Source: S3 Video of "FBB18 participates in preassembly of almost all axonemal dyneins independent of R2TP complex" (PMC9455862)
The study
The authors examine what FBB18, the Chlamydomonas homologue of human CFAP298, does in cilia formation and in the assembly of axonemal dyneins, the motors that drive ciliary beating. Chlamydomonas is a unicellular alga; wild-type cells normally carry two cilia about 12 µm long. The fbb18-1 strain has a foreign DNA insertion in the last exon of FBB18.

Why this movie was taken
It is one of three motility movies, the others showing wild-type cells and fbb18-1 cells expressing a truncated FBB18 (Δ252–277). Here fbb18-1 cells express full-length FBB18 tagged with 3xHA. The image is a single grey panel of live cells in phase contrast (40x objective, per the methods); there is no fluorescent marker. Captured at 400 fps (2.5 ms per frame) and played at 10 fps; the 61 frames span about 150 ms if none were dropped. No scale bar or clock is printed.

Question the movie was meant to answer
Do these cells move, and if so, how do the cells and their cilia move from frame to frame?

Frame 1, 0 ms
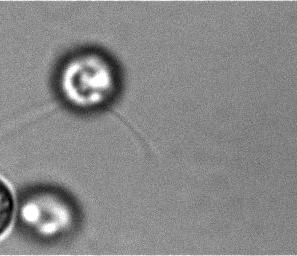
The upper cell has assembled two cilia, so this fbb18-1 cell carrying FBB18-3xHA can build these organelles; whether their motors work is what the coming frames must show. Each *Chlamydomonas* cilium is built on a basal body at the anterior pole around a 9+2 microtubule axoneme. Outer and inner dynein arms use ATP to slide neighbouring doublets, and structural links and regulation turn the sliding into bends. In wild-type cells the two cilia normally beat as a breaststroke at roughly 50–60 Hz, about 16–20 ms or 7–8 frames per cycle. Axonemal dyneins are preassembled in the cytoplasm before they enter cilia, and the study asks what FBB18 contributes. This movie tests whether the tagged full-length protein supports motility in the mutant.

The cilia leave the same side of the cell, splayed apart, so the anterior pole probably lies between them. One curves gently away for nearly a cell diameter before fading, perhaps out of focus; the other runs faintly past the field edge, so neither can be measured fully. This pose could belong to a beat or to paralysed cilia. The neighbouring cell shows no clear cilia, but they may be out of the focal plane.

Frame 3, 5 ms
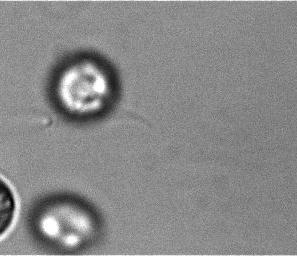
The upper cell's cilia are actively beating, and the cell swims cilia-first, which rules out the paralysed pose I left open. Over these 5 ms both cilia swing from a forward splay to a more sideways reach, and the visible part of the clearer one tightens into an arc beside the body. This fits part of an effective stroke, with dynein-driven doublet sliding pushing fluid backward. The body advances mainly in the first 2.5 ms and then nearly stalls. At this scale drag erases coasting, so the pause probably marks falling thrust as the cilia approach recovery. A small bright spot at the near end of the other cilium may be a sharp bend seen end-on.

The lower cell travels about a quarter of its width, in two similar steps, away from the cell at the field edge. That third cell stays put, arguing against stage drift. The lower cell's cilia remain unresolved, but two steps in the same direction suggest that they are working too.

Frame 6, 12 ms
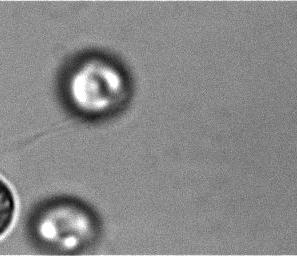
The upper cell resets the cilium nearer the field edge through what looks like a recovery stroke, then starts to push again. At 8 ms its base already points forward while the outer part stays folded; by 10 ms the bend lies near the far end, and by 12 ms the shaft is nearly straight and angled more sideways. Doublet sliding that shifts progressively outward along the axoneme would carry such a bend from base to tip. The body slips away from its ciliary side by 8 ms, nearly stops that retreat by 10 ms, then turns back toward that side by 12 ms while moving sideways. The other cilium fades from view, so synchrony cannot be judged. The altered body contrast at 12 ms may mean tilting.

The lower cell advances until 8 ms, then retreats over two frames, erasing that step. This back-and-forth swimming, probably from unseen beating cilia, supports working motors in both cells.

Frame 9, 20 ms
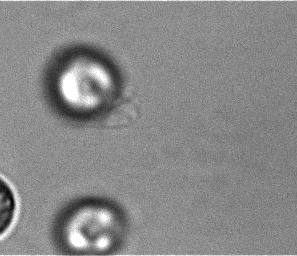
The upper cell passes from a push into another recovery phase, so its motors are reversing bends repeatedly. Until 15 ms the cilium nearer the field edge swings further sideways while the body barely moves. By 18 ms only a faint part remains beside the cell, and by 20 ms it is lost. On the opposite flank, a ciliary process emerges by 18 ms, and by 20 ms a compact loop stands off the body. This is probably the second cilium folded in recovery, although overlap of both cilia could look similar. As the loop forms, the body slips away from it, about a sixth of its width since 15 ms, as expected when returning cilia push the cell back. The last such slip was roughly 12 ms earlier, suggesting a fast rhythm, but one interval cannot set a beat frequency.

The lower cell resumes travel away from the stationary edge cell, covering about a third of its width, mostly after 15 ms. Its internal bright bodies shift relative to its outline, so it probably tilts or rolls as it swims.

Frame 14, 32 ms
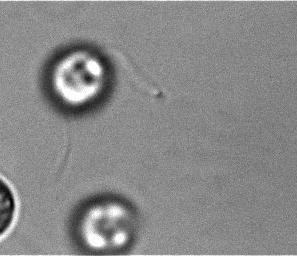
The upper cell finishes a recovery and redeploys both cilia, but they no longer look in step. At 22 ms two folded curls lie along its ciliary side, so the loop at 20 ms probably included both cilia, not just the second. The body's backward slip continues to about 22 ms and then almost stops. By 27 ms one cilium extends nearly straight toward the lower cell, and its far part bends rearward by 32 ms, as in an effective stroke. The other still carries a bright spot, probably a bend or tip seen end-on, which shifts outward as the shaft behind it straightens by 30 ms, suggesting late recovery. Opposed phases could explain the little forward gain, and the changing internal contrast suggests that the cell tilts.

The lower cell retreats about a tenth of its width until roughly 25 ms, then surges forward about a third between 27 and 32 ms. Its retreats recur after roughly 12–15 ms, coarsely compatible with fast, near-wild-type beating.

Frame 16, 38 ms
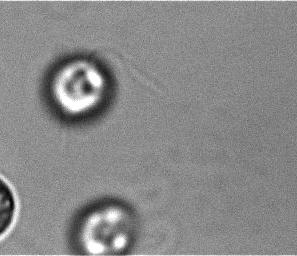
The upper cell's two cilia stay out of step, and their unequal forces probably swing the body sideways toward the lower cell. It moves about an eighth of its width, mostly in the first 2.5 ms. The cilium on the far flank loses its bright tip spot by 35 ms and arches around a new bend near its base, while its outer part stays trailed along the flank; by 38 ms it lies fainter and less arched. A bend close to the base with the outer shaft lagging is what recovery looks like early on, so this cilium is probably returning rather than pushing, although the sliding body blurs the comparison. The cilium facing the lower cell shrinks to a faint stub, consistent with ending its stroke and leaving the focal plane.

The lower cell edges forward until 35 ms, then slips back slightly. Its own cilia now come into view: a faint folded loop stands on each side of its leading end at 35 ms, and both are clearer at 38 ms. The pair is therefore probably refolding together in recovery, as in a breaststroke, which fits the slip. The retreat comes roughly 12-15 ms after the last one, strengthening the case for a fast, repeating beat.

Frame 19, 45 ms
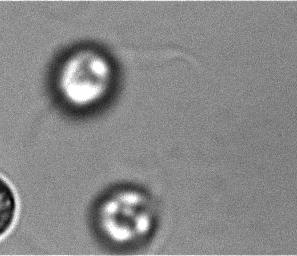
The upper cell extends its far-flank cilium, then makes a forward and sideways step. By 40 ms the shaft arches near its base. By 45 ms it stands out nearly straight from the cell, with the bend now close to the hooked tip. A bend travelling outward like this supports the recovery proposed at 38 ms and puts it near its end. The body hardly moves until 42 ms, then shifts about an eighth of its width, away from the lower cell. A faint line behind the opposite flank may be the other cilium, swept back after a push that drove this step. The two would still be out of phase.

The lower cell slips slightly until 40 ms, then surges about a third of its width, mostly after 42 ms. The loops on its leading side give way to a faint arc along its flank, probably a cilium swept back by the effective stroke. Both cells jump together while the edge cell stays still, so stage drift is unlikely, but a dropped frame could exaggerate their speeds.

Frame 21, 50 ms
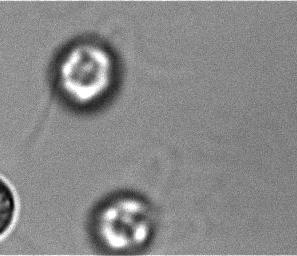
The upper cell finishes deploying its far-flank cilium and has folded a cilium again by 50 ms. By 48 ms the shaft is straighter and its hook nearly gone, as when a recovery bend runs out to the tip. At 50 ms that outstretched shaft is gone, and a folded loop stands at the anterior end with its outer part trailing along the same flank. This is probably the same cilium starting its next recovery, which would place its whole push between these two frames; a dropped frame would explain that. The brighter ring inside the body suggests the cell also tilted. The opposite trailing process becomes clear and joins the body outline, supporting its identity as the other cilium. It hardly changes direction while the far-flank one refolds, so the two remain out of step.

The lower cell probably begins recovery: a small loop at its shoulder at 48 ms stands well off the body by 50 ms. Meanwhile the body moves about a tenth of its width, mostly sideways away from that loop and slightly backward, roughly 12 ms after its previous slip. The two swimmers move apart in the last 2.5 ms, which stage drift cannot explain.

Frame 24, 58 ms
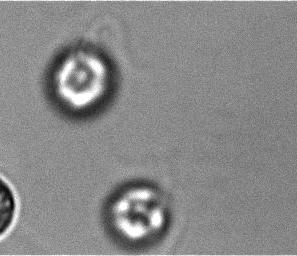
The lower cell turns its recovery into a push. Its body holds nearly still until 52 ms, then advances about a quarter of its width in two similar steps. As it moves, the looped outline at its shoulder collapses and faint arcs lie close along its flank, probably cilia swept back by the effective stroke. The internal bright bodies keep their arrangement, so this is mostly translation rather than rolling. Surges now recur roughly every 12–15 ms, as rapid as a normal beat or more so, although coarse sampling or dropped frames could shorten the apparent interval.

The upper cell does the opposite. A loop ahead of its body sharpens between 52 and 58 ms, with a strand along the adjacent flank, while the body slips backward about a tenth of its width, mostly in the last 2.5 ms. This fits recovery, though which cilium forms the loop is uncertain. The trailing process fades by 55 ms and is gone by 58 ms, so that cilium has either begun returning too or left focus.

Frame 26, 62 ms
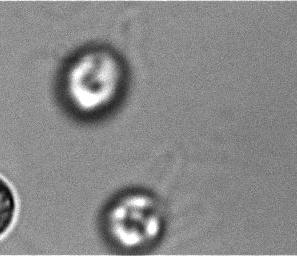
The lower cell draws both cilia back through recovery, and the pair is now clear. At 60 ms a folded loop stands on each side of a notch in the body outline, probably the anterior pole, so the two look roughly in step, as in a breaststroke. By 62 ms one cilium has unfolded into a narrow forward strand, and its partner shows only as faint lines on the other side of the notch. The body slips about a tenth of its width away from them, roughly 10-12 ms after its last slip, again consistent with a beat at least as fast as normal.

The upper cell also finishes one cilium's recovery. Its loop shrinks at 60 ms as the body still slips, mostly sideways, then gives way by 62 ms to a process reaching farther ahead, as a bend running out to the tip would produce. On the opposite flank, where the other cilium trailed until 55 ms, a faint process stands forward at 60 ms and points more sideways by 62 ms. This is probably that second cilium already starting its push, so the two remain out of step. The bright ring opens and its centre darkens, so the cell probably tilts.

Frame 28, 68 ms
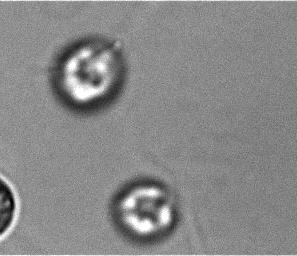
The lower cell drives both cilia through an effective stroke, supporting the in-step breaststroke proposed at 62 ms. At 65 ms the forward strand has already swung sideways while the body barely advances. By 68 ms faint processes curve back on either side of the anterior notch, and the body has surged about a quarter of its width toward the notch side, nearly all in the last 2.5 ms. This is roughly 10-12 ms after the previous surge, again suggesting a fast beat if no frames were dropped. The internal bright bodies keep their arrangement, so the cell translates rather than rolls.

The upper cell turns from recovery to thrust, advancing by 65 ms and then sliding mostly sideways, away from the lower cell. The process ahead fades while the one on the opposite flank, seen since 60 ms, stands straight out sideways at 65 ms and is faint and farther back by 68 ms. This steady rearward swing is probably the second cilium's effective stroke. By 68 ms a dark line ending in a bright spot crosses the anterior rim, perhaps a cilium bent toward the viewer. The shifting internal contrast again suggests tilt, so the timing between its cilia remains uncertain.

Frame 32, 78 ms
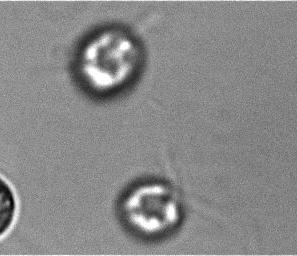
The lower cell now shows its breaststroke clearly, with both cilia in step through a whole recovery. At 70 ms faint processes still trail along its flanks. By 72 ms matching loops stand on either side of the anterior notch, and by 75 ms they reach farther forward as the body slips back slightly. By 78 ms the loops have opened into two nearly straight, widely splayed strands and the body advances again, so the effective stroke has probably begun. Such matched bends imply similarly timed dynein switching in both axonemes. Folded loops last appeared about 12-15 ms earlier, fitting a beat at least as fast as normal.

The upper cell barely moves until 72 ms, then surges toward its ciliary side by about a third of its width, mostly after 75 ms. Its spot at the anterior rim gives way to a short forward process, but its ciliary phases remain unclear. Both cells change abruptly in the last step, so a dropped frame could shorten these intervals.

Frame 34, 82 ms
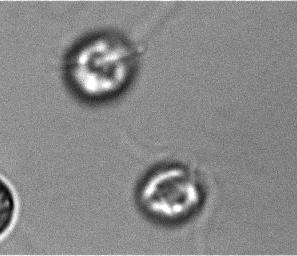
The lower cell carries out the effective stroke that I inferred was starting at 78 ms, with both cilia still in step. By 80 ms its two strands have swung wide of the anterior notch while the body gains only about a tenth of its width. By 82 ms one curves over the near shoulder and the other trails down the opposite flank, and the body has surged another quarter toward the notch. Both axonemes therefore sweep nearly straight cilia backward together, as in a normal breaststroke. The previous surge came about 15 ms earlier, matching a fast, near-normal beat if no frames were dropped.

The upper cell holds almost still until 80 ms, then slips back about an eighth of its width as longer, faint processes extend ahead, probably during recovery. A short process stands sideways from the flank away from the lower cell at 78-80 ms, as it did at 65 ms, and at 82 ms a dark line ending in a bright spot again crosses the anterior rim, as at 68 ms. Both poses return after about 15 ms, so each cilium probably repeats its stroke at a similar rhythm, though tilt could contribute.

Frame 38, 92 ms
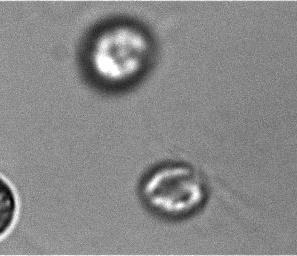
The lower cell runs through another in-step recovery and begins its next breaststroke. By 85 ms new bends have formed near both ciliary bases while the outer parts still trail along the flanks and the body holds still. By 88 ms the cilia stand ahead of the notch as paired folded loops, and the body slips back about a tenth of its width. One cilium is nearly straight forward by 90 ms, while its partner is only a faint arc. By 92 ms a straight strand points sideways and rearward, and the body has surged about a quarter of its width, as expected from an effective stroke.

The upper cell slips slightly until 88 ms, edges forward by 90 ms, then surges about a quarter of its width toward its ciliary side. Its cilia fade, and its thicker, softer rim suggests that it is leaving focus, so their phases are hidden.

Both cells jump in the last step while the edge cell stays put. The lower cell's surges are now only 10 ms apart, after 15 ms before, so missing frames probably explain my "faster than normal" estimates.

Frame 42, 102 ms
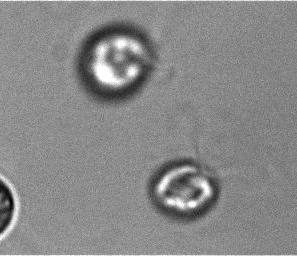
The lower cell completes its effective stroke, then carries both cilia through another in-step recovery. By 95 ms the visible straight strand has swung rearward along the flank, and the body gains about a tenth of its width toward the notch. The cell still edges forward at 98 ms, although paired loops already flank the notch, so a frame may be missing in that step. By 100 ms the loops stand farther ahead as the body slips back slightly. By 102 ms one cilium is nearly straight with a hooked tip, as when a recovery bend nears the end of the axoneme; its partner is only a faint, splayed line. The body moves sideways, perhaps from unequal early thrust. Paired loops recur about every 13 ms from 60 to 100 ms, regular enough to suggest a steady beat, though its absolute rate depends on the frame timing.

The upper cell slips back and sideways between 95 and 100 ms as a short process with a bright tip appears ahead of its anterior rim, probably a cilium in recovery. By 102 ms the slip has stopped, and this process dims and tilts toward the flank facing the lower cell.

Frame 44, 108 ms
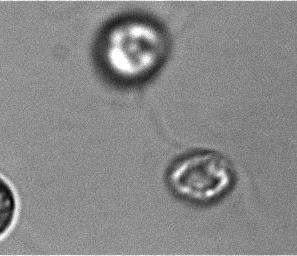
The lower cell drives both cilia through another effective stroke, following the recovery seen at 102 ms. By 105 ms the forward strand has swung toward the near shoulder and its partner bends out on the opposite side, yet the body gains less than a tenth of its width. By 108 ms one cilium arches past the shoulder toward the upper cell, the other trails down the far flank, and the body has surged about a fifth of its width toward the notch. The last surge came about 15 ms earlier.

The upper cell also turns to thrust. Its short anterior process swings toward the flank facing the lower cell by 105 ms, and a faint stub lies farther round that flank by 108 ms, probably the same cilium. The body advances in the same two-step pattern. The far end of the lower cell's arching cilium nearly meets this stub, so their boundary is uncertain.

Both cells jump similarly in the last step while the edge cell stays put, so another dropped frame is possible.

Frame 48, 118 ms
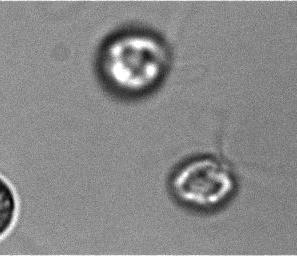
The lower cell finishes one effective stroke, resets both cilia together and reaches the start of the next. At 110 ms a cilium still trails over the near shoulder as the body gains about a tenth of its width. By 112 ms paired loops flank the anterior notch, and the body slips back through 115 ms as they reach forward. By 118 ms one cilium is nearly straight ahead and the other a faint, splayed line, while the body shifts sideways, much as at 102 ms. Paired loops return about 15 ms after the last set, so both axonemes keep switching bends together.

The upper cell's trailing cilium separates clearly from its neighbour's at 110 ms, settling the uncertain boundary at 108 ms. It sweeps rearward by 112 ms as a loop emerges at the anterior rim, which enlarges and then lengthens forward by 118 ms, as in recovery. The body slips backward at 115 ms but mostly drifts sideways, toward the lower cell, probably from unequal ciliary forces.

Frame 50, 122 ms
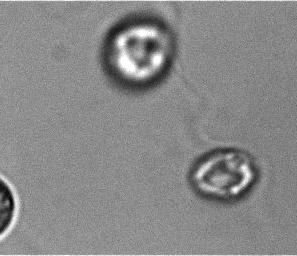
Both swimmers drive effective strokes, and the upper cell now appears to use both cilia. Its anterior loop has given way by 120 ms to a hooked process on the flank facing the lower cell, while a curved strand lies along the opposite flank. By 122 ms the former is straighter and points outward and rearward. The body moves about a seventh of its width in two similar steps, forward but mostly sideways, away from the lower cell. This splayed pair looks closer to in-step than the opposed phases I inferred early on, so those may have been transient or partly an effect of tilt, though unequal thrust probably persists.

The lower cell surges about a quarter of its width by 120 ms, then gains only another tenth as its near cilium sweeps from forward to over the shoulder. Its partner is barely visible on the far flank. The last surge came about 12 ms earlier, so dynein-driven bending continues its fast, steady cycle. The neighbours' cilia nearly meet, leaving their tips uncertain.

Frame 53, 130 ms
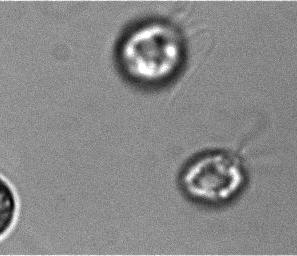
The upper cell completes its effective stroke and then starts what looks like a paired recovery, supporting the nearly in-step beat proposed at 122 ms. By 125 ms its visible cilium has swept behind the body, which surges about a sixth of its width forward and sideways, then nearly stalls by 128 ms. By 130 ms this cilium has bent near the anterior pole, its outer part still trailing straight along the flank, while a second short process stands beside the pole. The body slips back about a tenth of its width, as expected once recovery begins.

The lower cell is about 5 ms ahead. Paired loops flank its notch by 125 ms, reach forward at 128 ms, and by 130 ms one cilium is nearly straight with a curved tip, its partner faint and splayed. The body slips about a sixth of its width. Its loops return after about 12 ms, so the rhythm holds.

With the lower cell's cilia forward, the upper cell's trailing cilium now stands alone, at least about one cell diameter long, arguing against a severely shortened cilium.

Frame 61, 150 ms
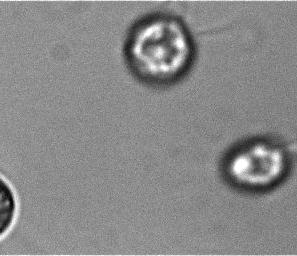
Both swimmers complete another ciliary cycle, with the lower still several milliseconds ahead. The upper cell carries its recovery bend outward at 132-135 ms, straightens that cilium sideways by 138 ms, then sweeps it rearward as a nearly straight shaft by 140-142 ms. Its body surges about a quarter of its width, mostly as the sweep begins. A loop with a long trailing outer part is back by 145 ms, about 15 ms after the last, and by 150 ms the cilium reaches outward as the body slips back. A short second process beside the pole suggests a paired recovery.

The lower cell surges about a third of its width by 135 ms, slips back through 145 ms with its cilia again ahead of it, and surges another third by 150 ms. By then they run past the field edge, so whether they refold together cannot be seen. Its internal contrast has changed, probably from tilting.

These fbb18-1 cells with tagged full-length FBB18 therefore swim by repeated bending waves, so their axonemal dyneins must be working. Comparison with the companion movies is needed to credit FBB18, and dropped frames limit the beat rate.

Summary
*Chlamydomonas* swims by dynein-driven sliding of axonemal doublets, which becomes bends that alternate between an effective stroke, with the cilium nearly straight, and a folded recovery. Two of the three visible cells do this repeatedly. The lower cell travels about three body widths in 150 ms. It surges forward when its cilia sweep back and slips when they refold, because drag leaves almost no coasting. Its cilia can be glimpsed as a pair of faint loops at 35-38 ms and clearly from about 60 ms, folding into matched loops (60, 72-75, 88, 98-100, 112 and 125 ms) and then sweeping back together (68, 82, 108 ms): a breaststroke. The upper cell makes almost no net progress until about 68 ms. Its cilia look out of step and its ciliary side turns. It then travels about one body width, with a more paired beat from about 122 ms. The lower cell surges about every 13 ms and the upper about every 15 ms by the nominal clock, slightly faster than the published beat of roughly 50-60 Hz (PMC11098555, PMC7616080). The steps between frames are uneven in all three movies of this set, so missing frames probably shorten these intervals. The edge cell stays still throughout.

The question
Yes, these cells move. The movie clearly shows that fbb18-1 cells expressing FBB18-3xHA swim with actively bending cilia, since two swimmers take different paths while the edge cell stays put. The lower cell's sequences at 70-82 and 98-108 ms best show in-step recovery followed by an effective stroke. The upper cell's at 130-142 ms shows a bend travelling outward and the shaft then sweeping rearward. Waveform detail and beat frequency are only partly answered, because cilia leave focus and frame timing is uncertain. On the same nominal clock, wild-type cells in the companion movie repeat their stroke about every 12-13 ms, close to these cells, whereas the cell with truncated FBB18 takes about 20 ms. With so few cells this is suggestive only. Working axonemal dyneins are inferred from the bending. Whether the tagged protein restored them cannot be judged without untransformed fbb18-1 cells, which none of these movies shows.

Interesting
1. The upper cell's anterior side turns through well over a right angle in projection (0-58 ms) while its cilia look out of step, before it makes progress. This could be a brief loss of synchrony that redirects the cell; in wild-type *Chlamydomonas* slips interrupt the breaststroke, and larger losses of synchrony can make the swimming path wander (PMC3973360). I am moderately sure of the turn, less so of the asynchrony, because tilt and missing frames could mimic it. Longer recordings tracking both cilia could compare how often this occurs in rescued and wild-type cells.

2. The edge cell never moves, and no cilia are visible. It could be stuck to the glass, lack cilia, or express too little FBB18-3xHA. I cannot choose, since most of it lies outside the field. Anti-HA and acetylated tubulin staining of individual cells would test whether rescue is uneven.

3. The lower cell's bright bodies keep their arrangement through individual strokes but have changed by 150 ms, perhaps through the slow axial roll of normal swimming. Confidence is low, as focus also changes. Tracking the eyespot for several seconds would measure rotation.

